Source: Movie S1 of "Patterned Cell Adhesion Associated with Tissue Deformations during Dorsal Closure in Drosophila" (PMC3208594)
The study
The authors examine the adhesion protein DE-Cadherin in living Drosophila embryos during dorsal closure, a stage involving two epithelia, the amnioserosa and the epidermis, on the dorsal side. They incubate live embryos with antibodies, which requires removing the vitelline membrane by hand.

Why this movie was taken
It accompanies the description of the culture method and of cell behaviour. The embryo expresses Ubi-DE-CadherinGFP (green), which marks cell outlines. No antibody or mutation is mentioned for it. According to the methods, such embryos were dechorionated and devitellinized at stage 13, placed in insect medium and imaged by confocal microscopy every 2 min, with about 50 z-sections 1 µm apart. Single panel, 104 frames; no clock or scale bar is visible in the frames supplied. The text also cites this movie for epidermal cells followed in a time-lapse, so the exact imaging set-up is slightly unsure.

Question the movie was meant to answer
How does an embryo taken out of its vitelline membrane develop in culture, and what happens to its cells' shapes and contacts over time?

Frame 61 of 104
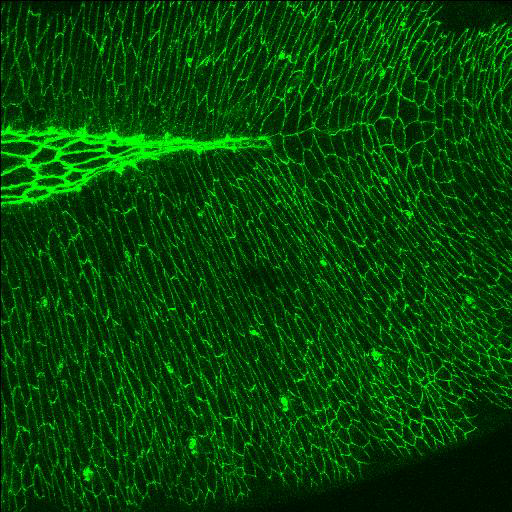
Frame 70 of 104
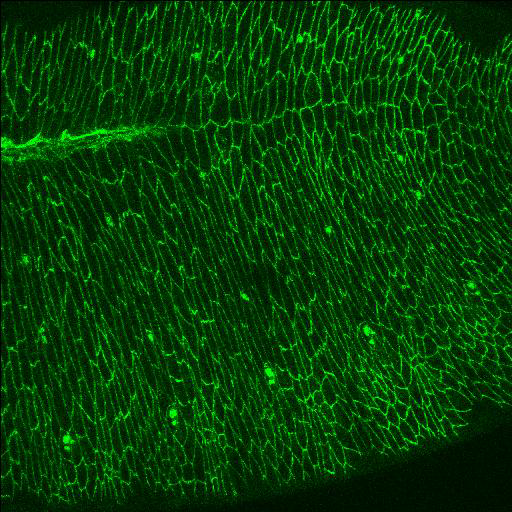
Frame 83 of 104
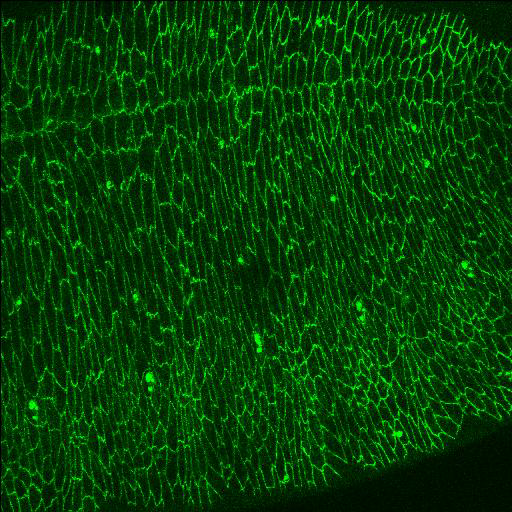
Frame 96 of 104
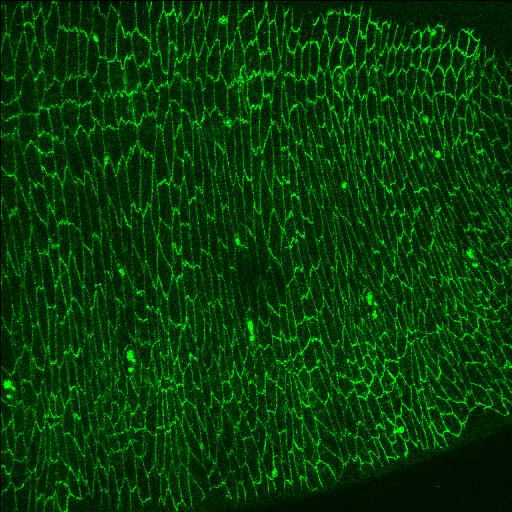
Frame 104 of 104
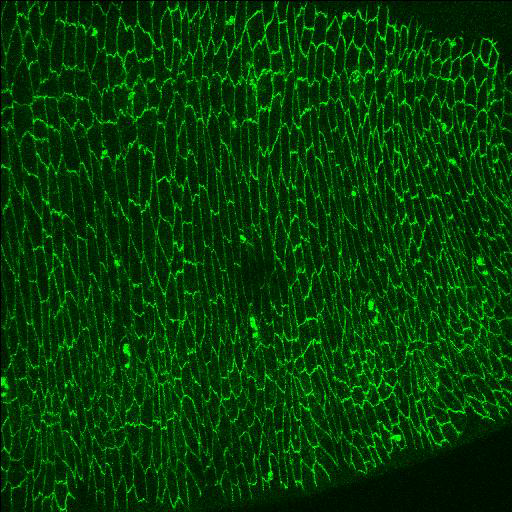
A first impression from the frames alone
Looped DE-Cadherin-rich contacts on the new seam recur at a spacing close to that of the lateral clusters, in roughly the same register. Seen: soon after sealing, one or two near-flank cells at the seam become a wide oval with thick, wavy DE-Cadherin outlines, unlike the slim blocks beside them. By frames 95-104, two or three such spots or loops lie along the seam, at about the same body-axis positions as the large lateral clusters. Smaller spots at intermediate dorsoventral levels fall roughly in the same columns. Inference: each segment may carry a column of specialised cells, and something segmental happens at the seam itself. Known from other work: at segment borders of closing embryos, 'mixer' cells are reprogrammed and intercalate into the leading edge, so these loops could be such cells. They could also be sensory-organ cells or local seam mismatches. The notes mention the spots beside the seam and the lateral clusters, but not their shared register.

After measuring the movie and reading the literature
Repeating cadherin spots along the fly's dorsal seam
In one fly embryo, three cadherin-rich sites appear about one segment apart along the sealed back: one is a real wide skin cell, and two are signals that shift inside ordinary skin-cell outlines, most simply explained as the tips of breathing tubes meeting under the skin.

Two things could not be tested: how deep the seam signals lie and which cells own them. There is one embryo, one projected channel and no second movie.

The first reader saw cadherin-rich loops along the new seam in step with the lateral clusters. The repetition is there: 3 of 3 fully visible segments carry a seam site, at x about 132, 252 and 356, near clusters at 126, 254 and 372. The match is better than chance (p 0.006 to 0.033), but post hoc with three sites, and an unselected scan also gives a peak out of register at 392.

The sites are not one kind of object. Only 1 of 3 is a loop-shaped cell. It is broad, with thick wavy borders, and looks so at frames 66-70 when the seam reaches it, so sealing does not make it. It could be a mixer cell, but other seam cells are as wide and there is no engrailed marker.

At the other 2 of 3 a signal arises inside ordinary cell outlines. At the left site, puncta near the cell's ventral border shift toward the seam (0.66 to 0.43) while brightening twofold, ending as one focus. None of 47 overlapping control columns matched its trend, though 5 shifted as far, and moving the window 6 px weakens it. At the right site interior signal jumps at frames 82-84; of 66 other columns only one rises as much, and that is the left site. Its wandering is judged by eye, and window positions there disagree in sign.

Tracheal dorsal branches are the simplest explanation, inferred and not shown. One pair per segment meets at the midline, following the leading edge. Their fusion cells lie under the epidermis, push filopodia into it away from junctions, carry punctate E-cadherin in front and build up E-cadherin-GFP on meeting. Deep stacks could bring this into the image. A two-sided approach was only glimpsed, and above the seam sites and controls do not differ. Loss of a narrow epidermal cell at the left site remains possible.

The lateral clusters stay with the tissue and are probably sensory-organ or similar cells; similar dots occur in fixed wild type.

All figures and supplements of the source paper were opened; none discusses the seam sites. The nearest known work is PMC4832058, and little is left as new.

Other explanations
Mixer cells at all three sites: fits segmental place and published biology; against, A and C signals lie inside ordinary outlines. ~0.12.
Apical constriction or loss of a narrow seam cell: A could be read so, puncta resolving to one line by frame 98; against, C keeps its outline and A's signal travels. ~0.12; not excluded for A without z.
Leftover amnioserosa: very bright at the seam until ~frame 77; against, A's signal starts at the cell's ventral border and moves toward the seam. ~0.07.
Sensory-organ cells at the seam: those spots are compact and stay with the tissue. ~0.05.
Large cadherin vesicles in epidermal cells: fits C's ring, not the spacing. ~0.08; the paper shows cadherin-positive vesicles in epidermis (Fig 2, S2).
Chance register: p 0.006-0.033, post hoc, n=3, one embryo.

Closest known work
Nearest: PMC4832058 (opened): punctate E-cadherin on dorsal-branch fusion cells under the dorsal epidermis, accumulating at the midline contact. Same: place, order, puncta, build-up. Differs: tracheal markers identify the cells; not read from a closure movie. Left as new: nothing mechanistic, only that a whole-epidermis cadherin movie may show it.
PMC13260368 (opened): tips follow the leading edge.
PMC7056964 (opened): one pair of dorsal branches per segment.
PMC2882433 (opened): mixer and intercalating cells at abdominal boundaries; thick looped outlines not described in the passages read.
PMC6469929 (opened): segment matching and E-cadherin remodelling of the seam.
PMC5344535 (opened): mentions mixer cells only.

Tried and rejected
Brightest-point tracking at A and C jumped between junctions and puncta. Frame-to-frame change did not separate sites (14-17.5) from controls (9-16.5). Interior excess below the seam: 18, 14.5, 14 at A, B, C against 3, 3, 10, 10 in controls; above the seam 10, 23, 5 against 4-13, i.e. no separation. Phase scan peaked at -6 px, too few periods. Cell width does not single out the sites. Control run for the motion measure: 5 of 47 controls shift as far as A, so shift alone is not evidence; neighbouring windows at A, B and C give mixed signs. Literature searches on embryonic sensory-organ cadherin found nothing useful.

